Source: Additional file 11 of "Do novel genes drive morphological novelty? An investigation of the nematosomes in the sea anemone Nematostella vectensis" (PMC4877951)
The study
The authors examine the cell types, behaviour and gene expression of nematosomes, small multicellular bodies that bud from the mesenteries and circulate in the body cavity of adult Nematostella vectensis. They contain stinging cells (cnidocytes) and bear cilia. They are also found in the jelly that binds the spawned egg masses, and their function and lifespan have been debated.

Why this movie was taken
To look at a spawned egg mass at a late stage, when the jelly is degenerating and most of the swimming larvae (planulae) have left. The text puts larval emergence at more than 48 h after fertilization at 25 °C; the exact age of this sample is not given. Single live view, apparently pale material on a dark background; no stain or fluorescent marker is mentioned. There are no labels, clock or scale bar, and the frame interval and magnification are not stated. The paper does not identify the individual objects in view, including the orange one.

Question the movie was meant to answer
What is the state of the material in the egg jelly at this late stage, and what, if anything, changes over the recording?

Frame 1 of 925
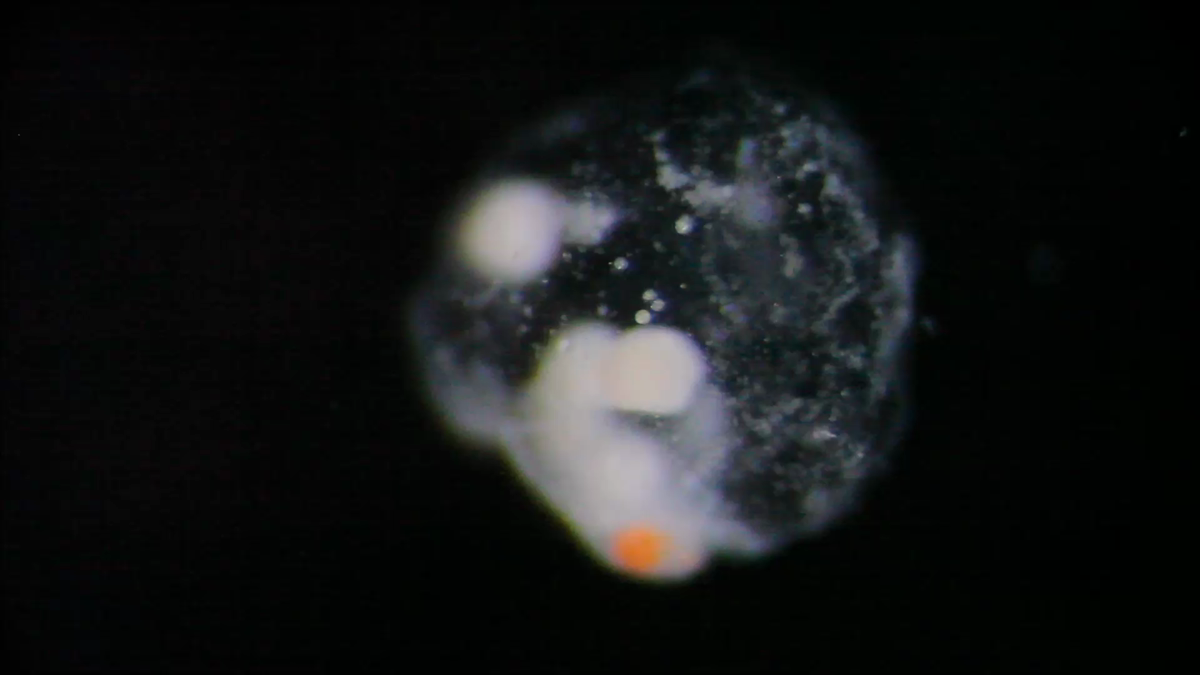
This is the remnant of a *Nematostella* egg mass. The female spawns eggs in a gelatinous matrix that holds the embryos together until ciliated planulae swim out, and she packages nematosomes into the same jelly. Nematosomes are balls of cnidocytes and ciliated cells that bud from the mesenteries. In the adult body cavity their cilia keep them moving; what they do in the jelly is debated, with defence of the embryos one possibility. The recording asks what remains once most larvae have gone, and whether any of it is still active.

The jelly is now largely vacated: a thin, hazy boundary still encloses it, but its interior is patchy, with clear space beside flocculent, granular material that is probably breaking-down matrix and cell debris. A few large, opaque, pale bodies remain, some pressed together in a cloudy mass; they could be unfertilized or arrested eggs, or late embryos and planulae. The small, discrete spheres in the clear space are roughly one-sixth as wide; if the large bodies are egg-sized, that fits nematosomes, though cnidocytes and cilia are not resolved. The orange body's identity is unknown. One still frame cannot show which of these are alive or beating cilia.

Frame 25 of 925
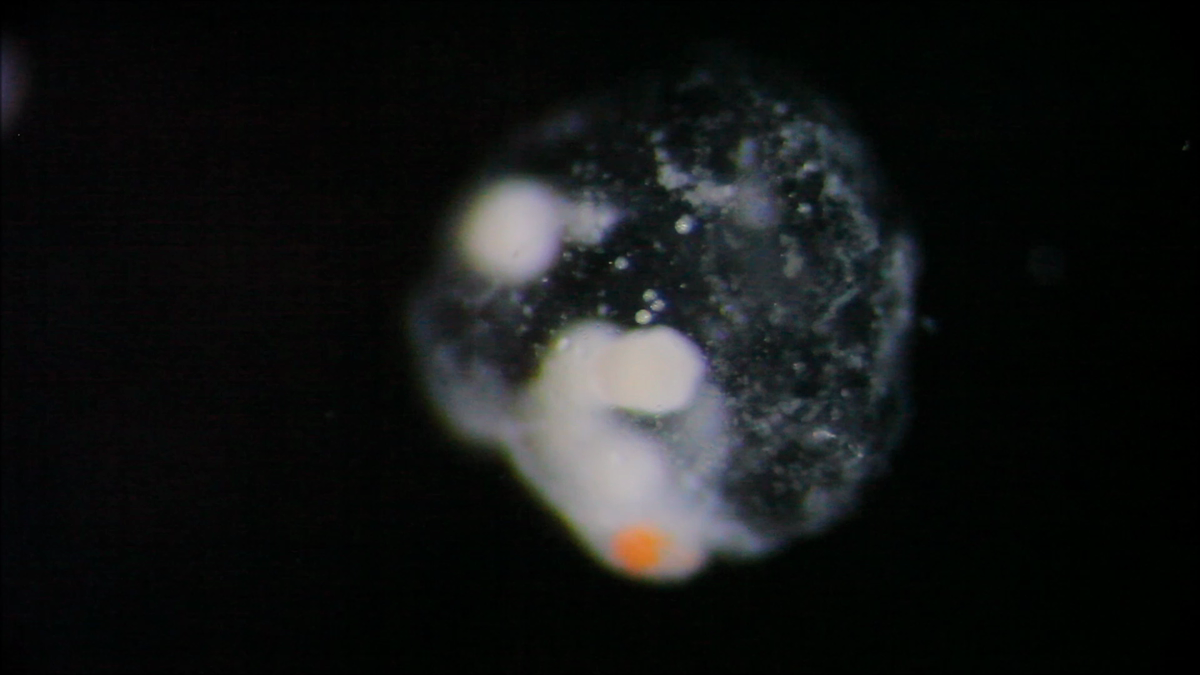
At least one of the large bodies left in the jelly is probably a living embryo or planula. The pale body at the top of the cloudy cluster goes from rounded with a flattened underside to longer and more angular, while staying in place. The large body below it keeps its outline, and the neighbouring jelly and small spheres hold position, so drift of the whole mass does not explain this. A non-spherical larva slowly turning on its ciliated surface would present such changing profiles; bending or contraction is also possible. This weakens the unfertilized-egg reading for the upper body, though cilia are not resolved.

The putative nematosomes keep their places, so they show no travel through the jelly; spinning on the spot cannot be excluded. Outside the mass, a blurred pale body enters the edge of the field late in the interval and is already sliding along it, while the egg mass stays still. It is possibly a planula that has already emerged, but too little is visible to distinguish swimming from drifting.

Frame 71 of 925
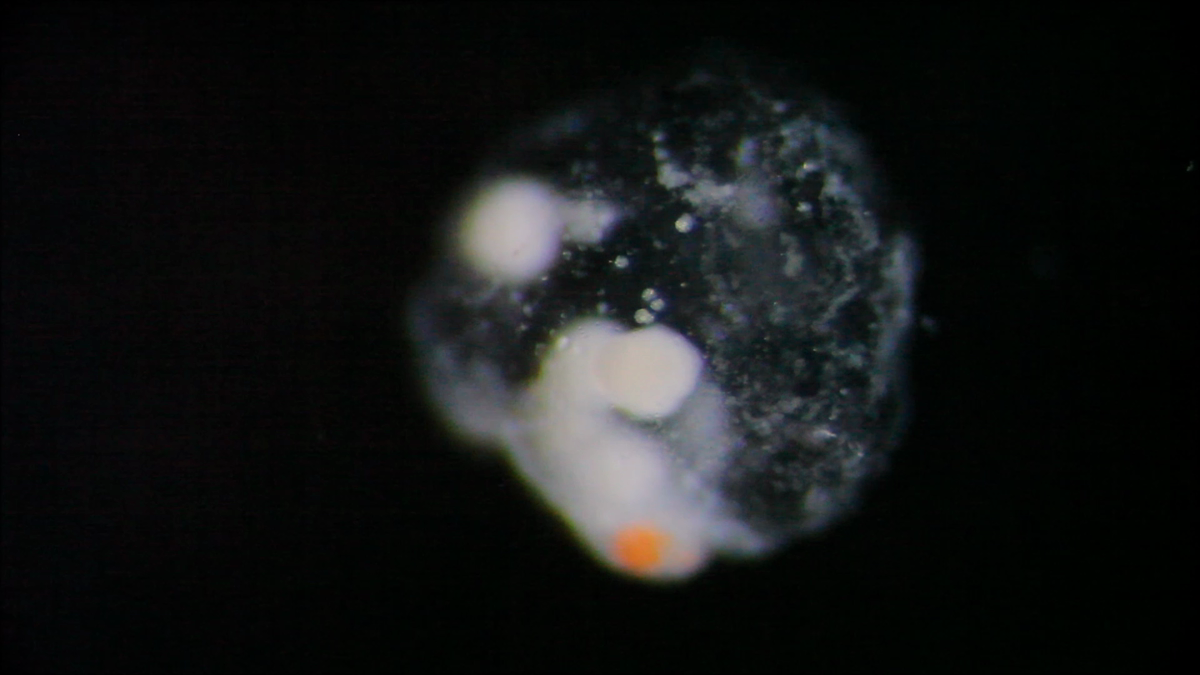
The upper pale body keeps changing its profile, supporting the reading of a living embryo or planula still held in the cluster. Its elongated, angular outline becomes shorter and deeper, with its lower side bulging toward the cloudy jelly, while it stays in place. The partly hidden body beside it alters its shoulder by an amount near the limit of what can be seen. Slow turning of a non-spherical larva could produce the main change, as could bending or contraction.

The blurred body outside the jelly glides along the edge of the field, covering about a twentieth of the embryo's width per frame, and is gone within about ten frames. Because the egg mass barely shifts, a swimming planula is more likely than bulk flow, though its shape and cilia are unseen.

A smaller sphere comes into view from behind the lowest of the three putative nematosomes, so this group holds four; the others keep their spacing. Bright points appear, shift and fade on their surfaces within tens of frames. Refractile stinging capsules catching the light as a sphere slowly turns on the spot would do this, although flow or a neighbour could be turning them. The jelly shows no measurable further breakdown.

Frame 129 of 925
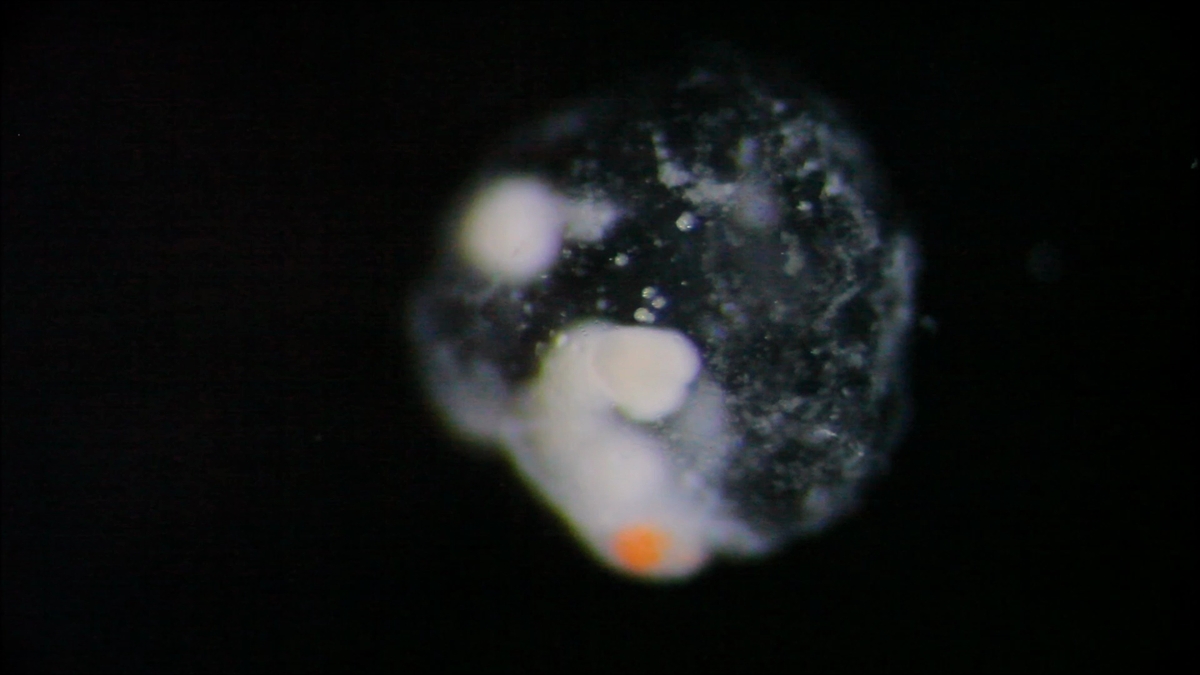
The upper pale body keeps reshaping in place, and it now shows a feature that plain rounding would not give. Its smooth, bulging outline gradually flattens on the side facing the small spheres, while a notch appears on the lower part of its free flank and deepens, dividing that flank into two unequal lobes. As it deepens, the notch also moves along the flank toward the spheres, which is what a groove carried by a turning body would do. A lobed or bent embryo turning slowly, probably on its cilia, fits this. A planula folding its body wall, with the fold passing along it, would also fit. Cleavage could make a furrow too, but is less likely if this body shares the late age of the brood. The slow, steady change without travel suggests an embryo or larva that is held in the cluster, and perhaps misshapen.

The putative nematosomes stay together. The smaller sphere slides farther out from behind its partner, the lowest of the original three, so the pair looks two-lobed; they may be rolling slightly or being nudged. None swims away. The other large bodies and the jelly do not visibly change.

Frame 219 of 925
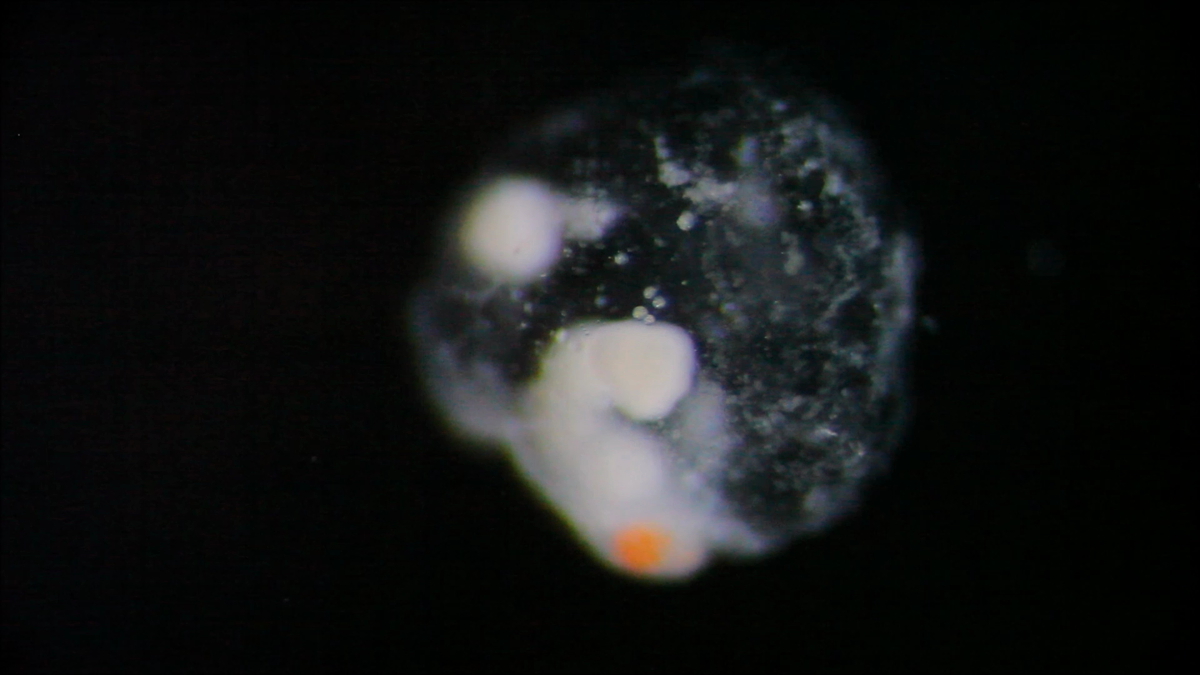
The lobed embryo or planula loses its cleft without dividing. The notch on its free flank shallows steadily and moves on along the flank toward the nematosomes, until the outline is a smooth, blunt triangle, while the body keeps its place in the cluster. This weakens cleavage further, since a furrow completing division should persist, although in early *Nematostella* embryos furrows can relax between cycles. A misshapen body slowly turning the cleft out of view fits best, but relaxation of a folded body wall would look similar.

The smaller nematosome swings round its larger partner, from beside it to below it, and comes to rest against the embryo's surface, which has itself risen to meet it. The two above them barely move. Such a local shift is more likely from contact with the turning embryo, or from ciliary flow close to its surface, than from movement of the jelly. The nematosomes' own cilia could contribute, but none shows sustained swimming. The other large bodies and the jelly remain unchanged.

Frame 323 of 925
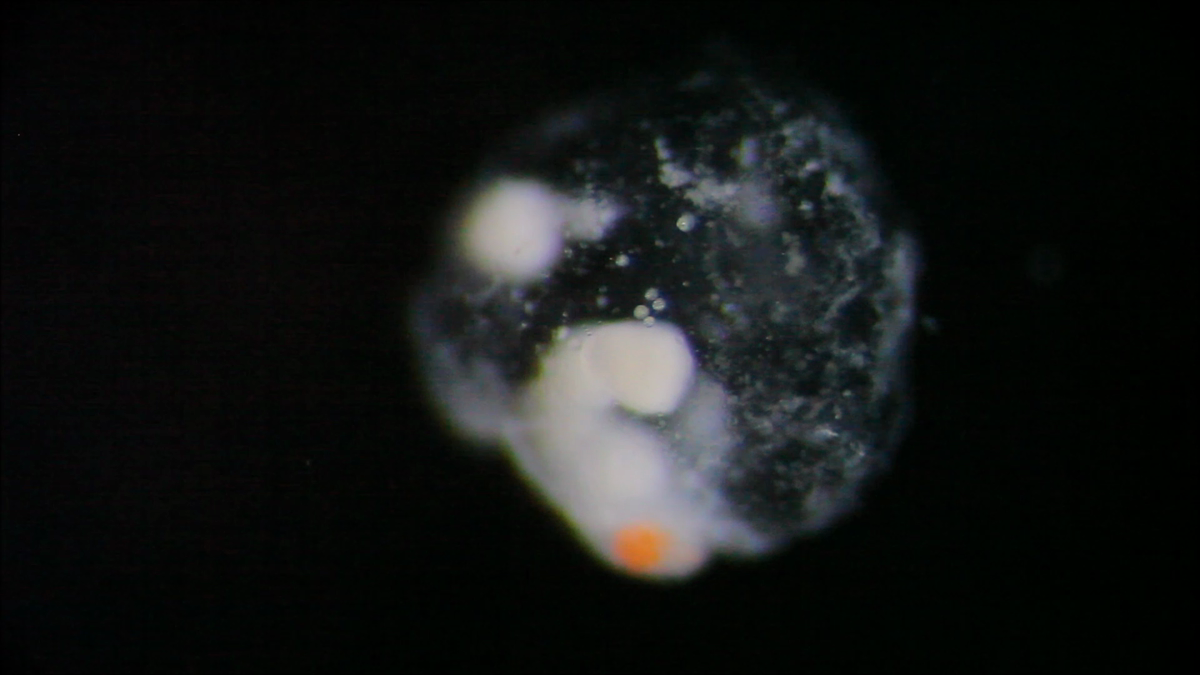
The held embryo or planula goes on changing its profile in place, but more gently than when its cleft came and went. Its exposed shoulder, square at first, slopes away; the narrow end of the blunt triangle becomes broader and shorter; and its opposite end shows farther into the cloudy cluster. The result is a longer, oblique outline with no new cleft. The shallow bends in its outline slide along the exposed rim toward the nematosomes, as the cleft did. Slow turning of an irregular body, probably by cilia, would carry them this way; a wave of body-wall contraction could too, while a simple relaxation on the spot fits less well. No sign of cell division appears.

The four putative nematosomes keep their arrangement, and the lowest stays against the embryo while the outline beside it changes. It is therefore not visibly being carried along now, which gives the idea that the embryo moved it no further support, and none of the four swims. The other large bodies and the jelly show no clear change, so this remnant's visible activity remains mostly confined to one body.

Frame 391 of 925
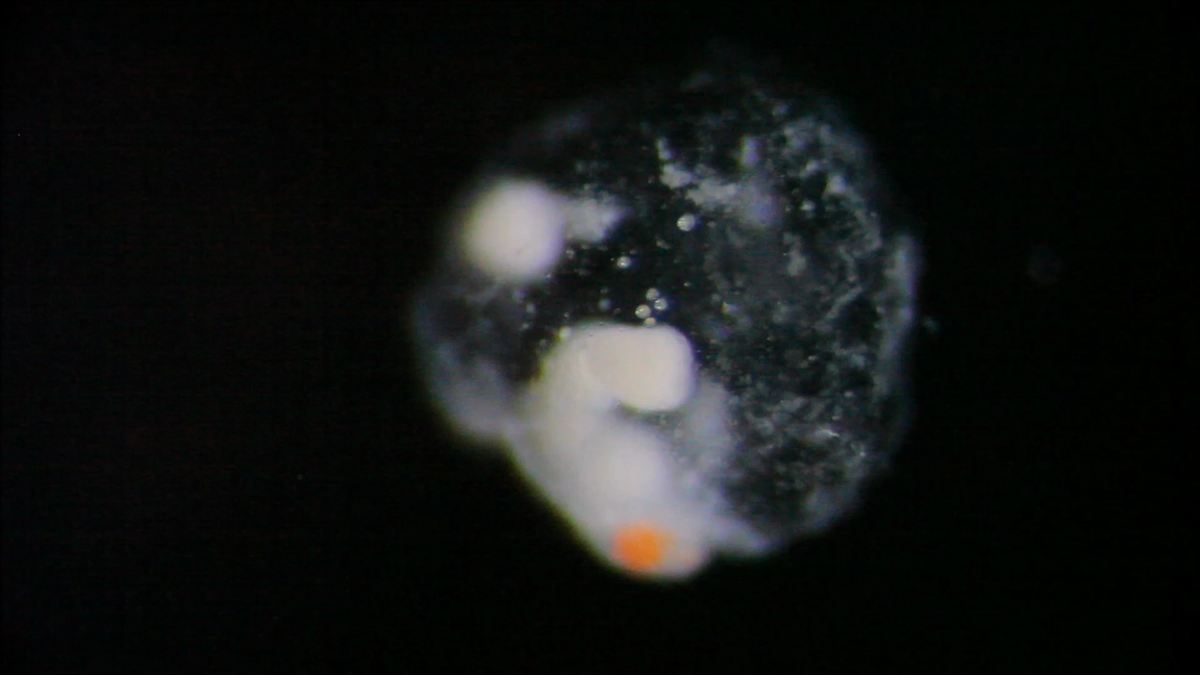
The held embryo or planula regains the square shoulder it had lost, so its shape change is reversible and not a one-way settling. Over this interval its sloping free end steadily fills out into a blunt, nearly upright face, and the underside rises slightly, turning the oblique outline into a block with rounded corners. A shallow dip may also be starting on the side facing the nematosomes, but it is barely above the limit of what can be seen.

This return counts against simple relaxation of a folded body wall. An irregular body turning slowly, probably on its cilia, could bring a similar profile back into view; alternating contraction and relaxation could too. No dividing furrow forms.

The four putative nematosomes keep their spacing, and the lowest still rests against the embryo. Bright points shift across the larger sphere of the lower pair and fade, which supports slow turning on the spot, but none swims. A dark mark on the neighbouring large body begins to slide toward the junction with the embryo, farther than the egg mass as a whole shifts, so that body may be rocking or being moved by its neighbour. The jelly and the remaining large bodies show no clear change.

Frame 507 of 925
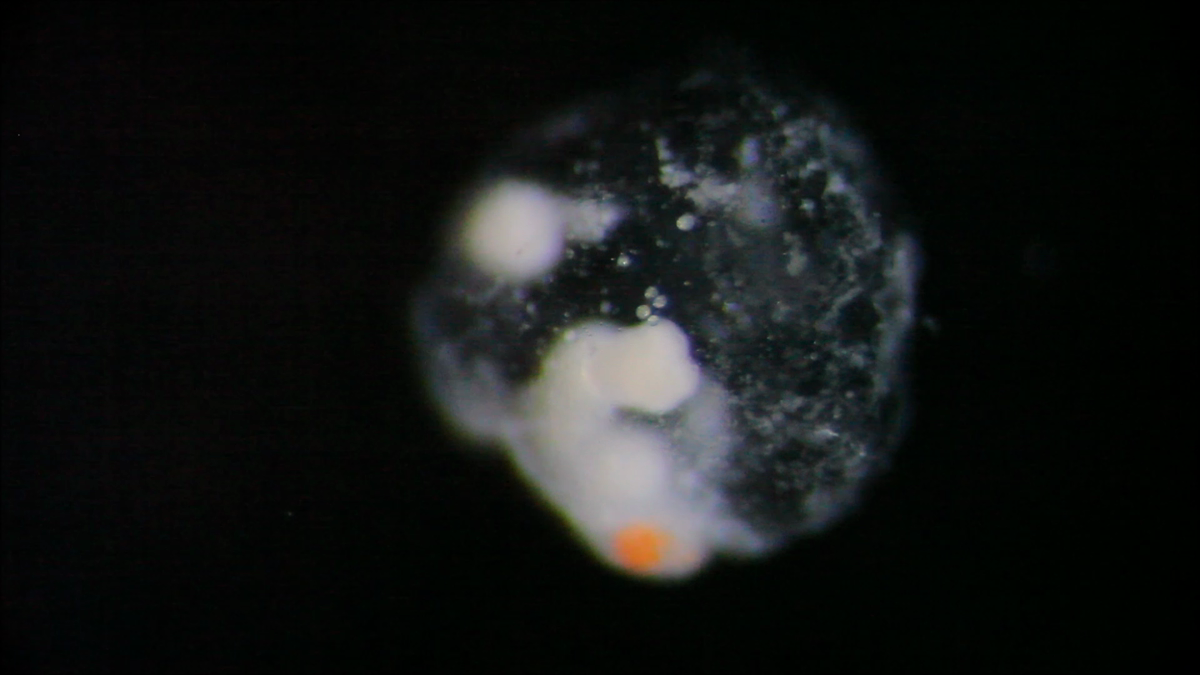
The held embryo or planula becomes lobed again, so its cleft is a recurring feature. The faint dip suspected earlier is real: it deepens into a broad saddle on the side facing the nematosomes, leaving a rounded lobe standing beside it. The lower free corner then pushes outward, and a notch opens between these two lobes, moving up the flank as it sharpens.

A permanently misshapen body turning slowly, probably on its cilia, would repeatedly bring such grooves into profile and carry them along the rim in one direction, as happens here and with the first cleft. However, the saddle was not evident when the flank cleft first appeared, so this is not an exact repeat; a tilting rotation or a passing wave of body-wall contraction could explain the difference. Cleavage remains unlikely, as nothing separates.

The lowest putative nematosome stays at the rising lobe's edge and shifts little, while the other three keep their spacing. A moving surface beside them therefore does not visibly sweep them away. The dark mark on the neighbouring large body slides farther toward the junction, by about a tenth of the embryo's width, while the jelly hardly moves. That body is therefore probably turning a little too, by its own cilia or pushed by the embryo. The jelly and the remaining large bodies show no clear change.

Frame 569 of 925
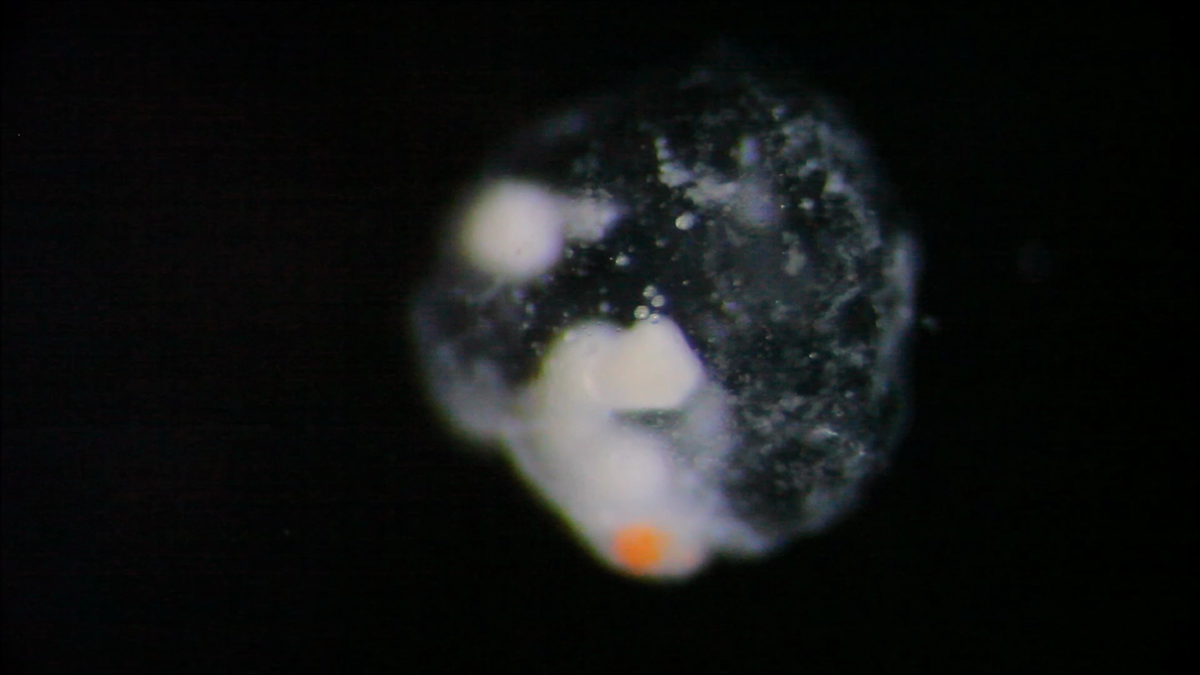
The held embryo or planula loses the notch between its two free lobes but keeps the saddle facing the nematosomes, so its grooves come and go separately. The notch moves up toward the upper lobe as it shallows, the flank smooths into a straight slope, the upper lobe narrows to a blunt peak, and the rounded underside flattens, turning the free end into a wedge. Once again, a cleft disappears without anything separating, which is further evidence against cleavage.

Slow turning of an irregular body, probably by cilia, explains this well if one groove is carried out of profile while the other stays at the edge. The flat underside also recalls the outline at the start, although one resemblance does not establish a repeating cycle. Local contraction of the body wall could open and close separate grooves, but it would have to travel along the body to move the notch this way.

The lowest nematosome stays against the lobe as it sharpens, and the other three keep their arrangement. The other large bodies and the jelly show no clear change.

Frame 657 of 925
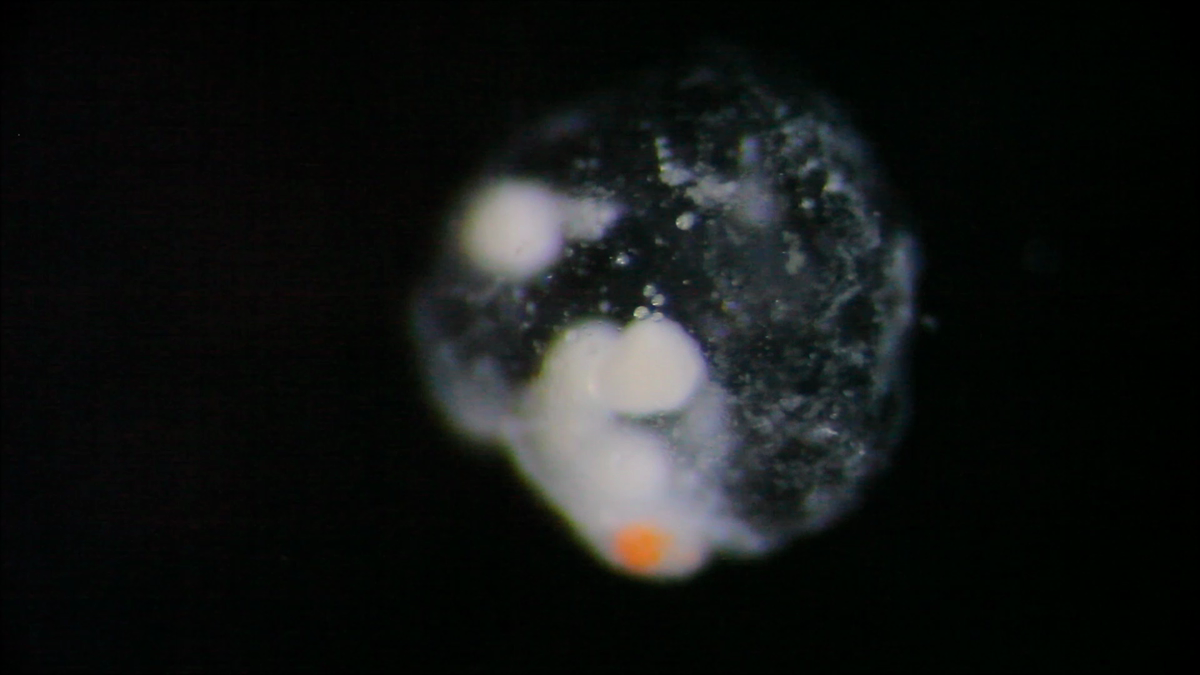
The held embryo or planula rounds up, losing almost all the angles it showed as a wedge. Its flat underside bows outward first, then the blunt peak broadens and the straight free flank becomes convex, until the outline is nearly a smooth ball with only slight shoulders. All the exposed sides change together, unlike the separate grooves seen earlier. An irregular body turning a smoother face, or one end, toward us could do this; so could relaxation of a contracted body wall. Nothing separates, so cleavage gains no support.

The body's edge against its neighbour is now clearer, and the remaining dip lies where the two meet. The saddle I described as a groove in this body may therefore have been partly that junction.

The lowest nematosome stays at the lobe's top, now partly overlapped as the lobe broadens, and the other three hold their arrangement. The other large bodies and the jelly show no clear change.

